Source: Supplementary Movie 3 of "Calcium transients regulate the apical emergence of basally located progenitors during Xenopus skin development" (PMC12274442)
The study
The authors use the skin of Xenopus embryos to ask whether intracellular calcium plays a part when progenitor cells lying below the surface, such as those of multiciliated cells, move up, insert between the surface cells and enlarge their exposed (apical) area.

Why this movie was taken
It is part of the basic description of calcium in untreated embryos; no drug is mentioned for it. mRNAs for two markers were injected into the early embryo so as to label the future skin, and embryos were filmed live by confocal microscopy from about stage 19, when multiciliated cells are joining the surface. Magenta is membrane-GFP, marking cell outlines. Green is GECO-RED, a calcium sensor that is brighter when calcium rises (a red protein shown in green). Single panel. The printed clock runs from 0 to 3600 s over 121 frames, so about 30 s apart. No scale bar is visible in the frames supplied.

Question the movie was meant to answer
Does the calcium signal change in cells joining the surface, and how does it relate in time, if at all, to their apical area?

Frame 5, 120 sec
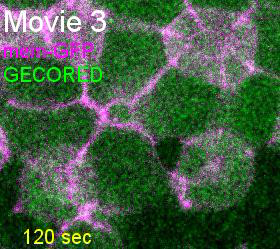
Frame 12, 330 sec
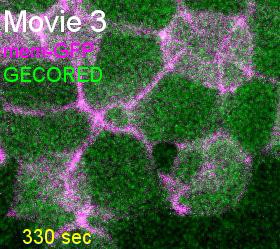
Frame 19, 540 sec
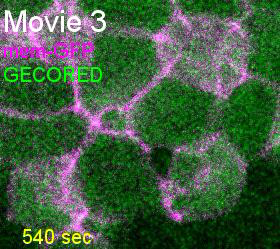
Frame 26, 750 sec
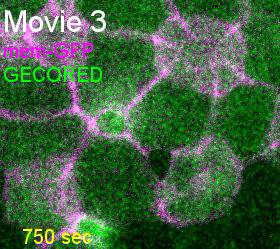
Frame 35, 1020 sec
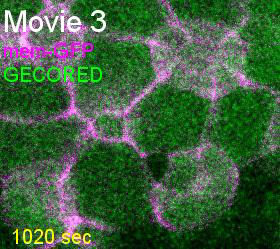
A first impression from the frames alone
Two separated joining-cell candidates show calcium pulses in the same 30 s interval while the goblet cell between them stays quiet. Seen: both profiles are at rest at 720 s, bright in GECO-RED at 750 s and back at rest at 780 s (the second only in the part not covered by the clock), and the second looks brighter. The lower goblet cell between them does not change. This is the only pulse seen in either cell, so sharing one sampling interval in an hour is unlikely if each cell fires independently, although two events cannot exclude chance. Inference: a shared trigger reaches joining cells selectively, for example through inner-layer coupling, a diffusible ligand such as ATP, or a mechanical event that only inserting cells sense. The background asks about calcium and area within a cell, not coordination between joining cells.

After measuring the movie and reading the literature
Two joining skin cells flash calcium in step
In one movie of frog embryo skin, two small cells on opposite sides of one surface cell brightened with calcium in the same single 30-second frame while that surface cell stayed dark; other movies mostly show unpaired flashes, so chance is the likeliest reason.

First, what counts against the idea: the test it needs, fast imaging of marked cells with time-shuffled pair statistics, cannot be run on 30 s movies, and the coarse substitute gave no significant same-frame excess.

When multiciliated-cell precursors push up into the frog embryo's skin they show brief calcium rises. In Movie 3, two such candidates on opposite sides of one goblet cell flashed in the same frame.

That is real, but it is one pair. Frame 26 is the only one with a clear flash in the scan. The upper cell rises from about 117 to 166 and the lower from about 104 to 208, both falling by the next frame; the goblet between them and the membrane channel do not change. The goblet above the upper cell rises slightly, probably from the flashing cell body beneath it. Sampling cannot give order or show a travelling signal. The lower cell is at the frame edge and lost by about frame 45-50, so it was not watched for an hour. Neither cell carries an identity marker.

Are the cells coordinated? The paper says transients are cell-autonomous and asynchronous; the figures I opened (Fig. 1, Supplementary Fig. 1) do not test this. Movie 1 has one persuasive parallel: around frames 20-24 two small cells across a dark goblet brighten together, about ten-fold and five-fold. Neighbours also brighten in succession in frames 1-5, possibly a response to the start of imaging.

Across events the evidence is weak. In the strict Movie 1 test, nearby pairs within one frame exceeded chance in the whole record (6 against 2.46, p 0.03) but not after frame 10 (3 against 1.15, p 0.10). Same-frame near pairs were 1 of 76 against 0.57 (p 0.47), or 1 of 45 against 0.26 (p 0.25). Over all distances after frame 10 there were 2 against 3.05. Movie 2 traces gave no same-frame pair in 15 detections, and the Movie 8 control none in 8 after its first frame, although two fell in adjacent frames. A looser analysis gave smaller p values, which I discount.

Chance overlap is therefore the likelier reading (about 65%), with short-range co-activation a live rival (about 25%). Cause is untested: nothing here separates ATP, gap junctions or mechanics. Bursts in developing multiciliated cells are independently described as stochastic (PMC11942550).

What remains is modest: two close-in-time pairs in two movies, and a published statement of asynchrony for which I found no pairwise test in the displays opened.

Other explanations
(1) Short-range co-activation of neighbouring joining cells (ligand, mechanics or deep-layer coupling): about 25%. For: Movie 1 frames 20-24, two small cells about 87 px apart rise 17 to 180 and 32 to 172, a goblet between them only 10 to 14; whole-record near pairs within one frame 6 against 2.46 (p 0.03), or 5 against 2.03 (p 0.04) for stronger events; neighbours brighten in succession in frames 1-5. Against: after frame 10 this falls to 3 against 1.15 (p 0.10) and 2 against 0.78 (p 0.18); all same-frame tests are negative; the Movie 1 transients last several frames and their onsets differ by about a frame, unlike Movie 3; one of that pair is at the image edge; a point between them rose 9 to 18, so blur or some spread is not excluded. (2) Reaction to the start of imaging: could explain the early Movie 1 cluster, not frame 26 of Movie 3; about 5%. (3) Two parts of one deep cell: about 3%; blobs are separate across a goblet. (4) Illumination, focus or splice artefact: under 2%; magenta and distant cells unchanged.

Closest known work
Nearest opened: PMC12274442 (source) - same transients, stated asynchronous; and PMC11942550 (opened at keyword passages) - calcium bursts in developing Xenopus multiciliated cells, appearing stochastically in individual cells, occasionally in other intercalating cells; no coordination between cells in the passages read. Left as new: only the observation of one same-frame pair in Movie 3 plus one overlapping pair in Movie 1. PMC7170879 (abstract only, not opened): Connexin43-dependent intercellular calcium waves in zebrafish multiciliated ependymal cells, a precedent in another tissue. Searches for neural-plate calcium work returned no open paper on the point.

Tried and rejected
Looser Movie 1 detection under a circular-shift null gave p down to 0.0002, but included edge and drift events, ignored early clustering, and tried many thresholds and radii; its own permutation null was often not significant. Not relied on. Movie 1 frame 14 'pair' involves an edge cell already bright; rejected. Movie 2 whole-frame detection was dominated by drift jumps near frames 32-36; only registered traces used, and these are noisy. Movie 8 is pseudo-coloured; a second colour channel gave one extra detection (frame 39), also unpaired; frame-1 detections occur in control and U73122 and were ignored. My first draft undercounted the Movie 8 detections and the Movie 2 near-coincidences; corrected here.

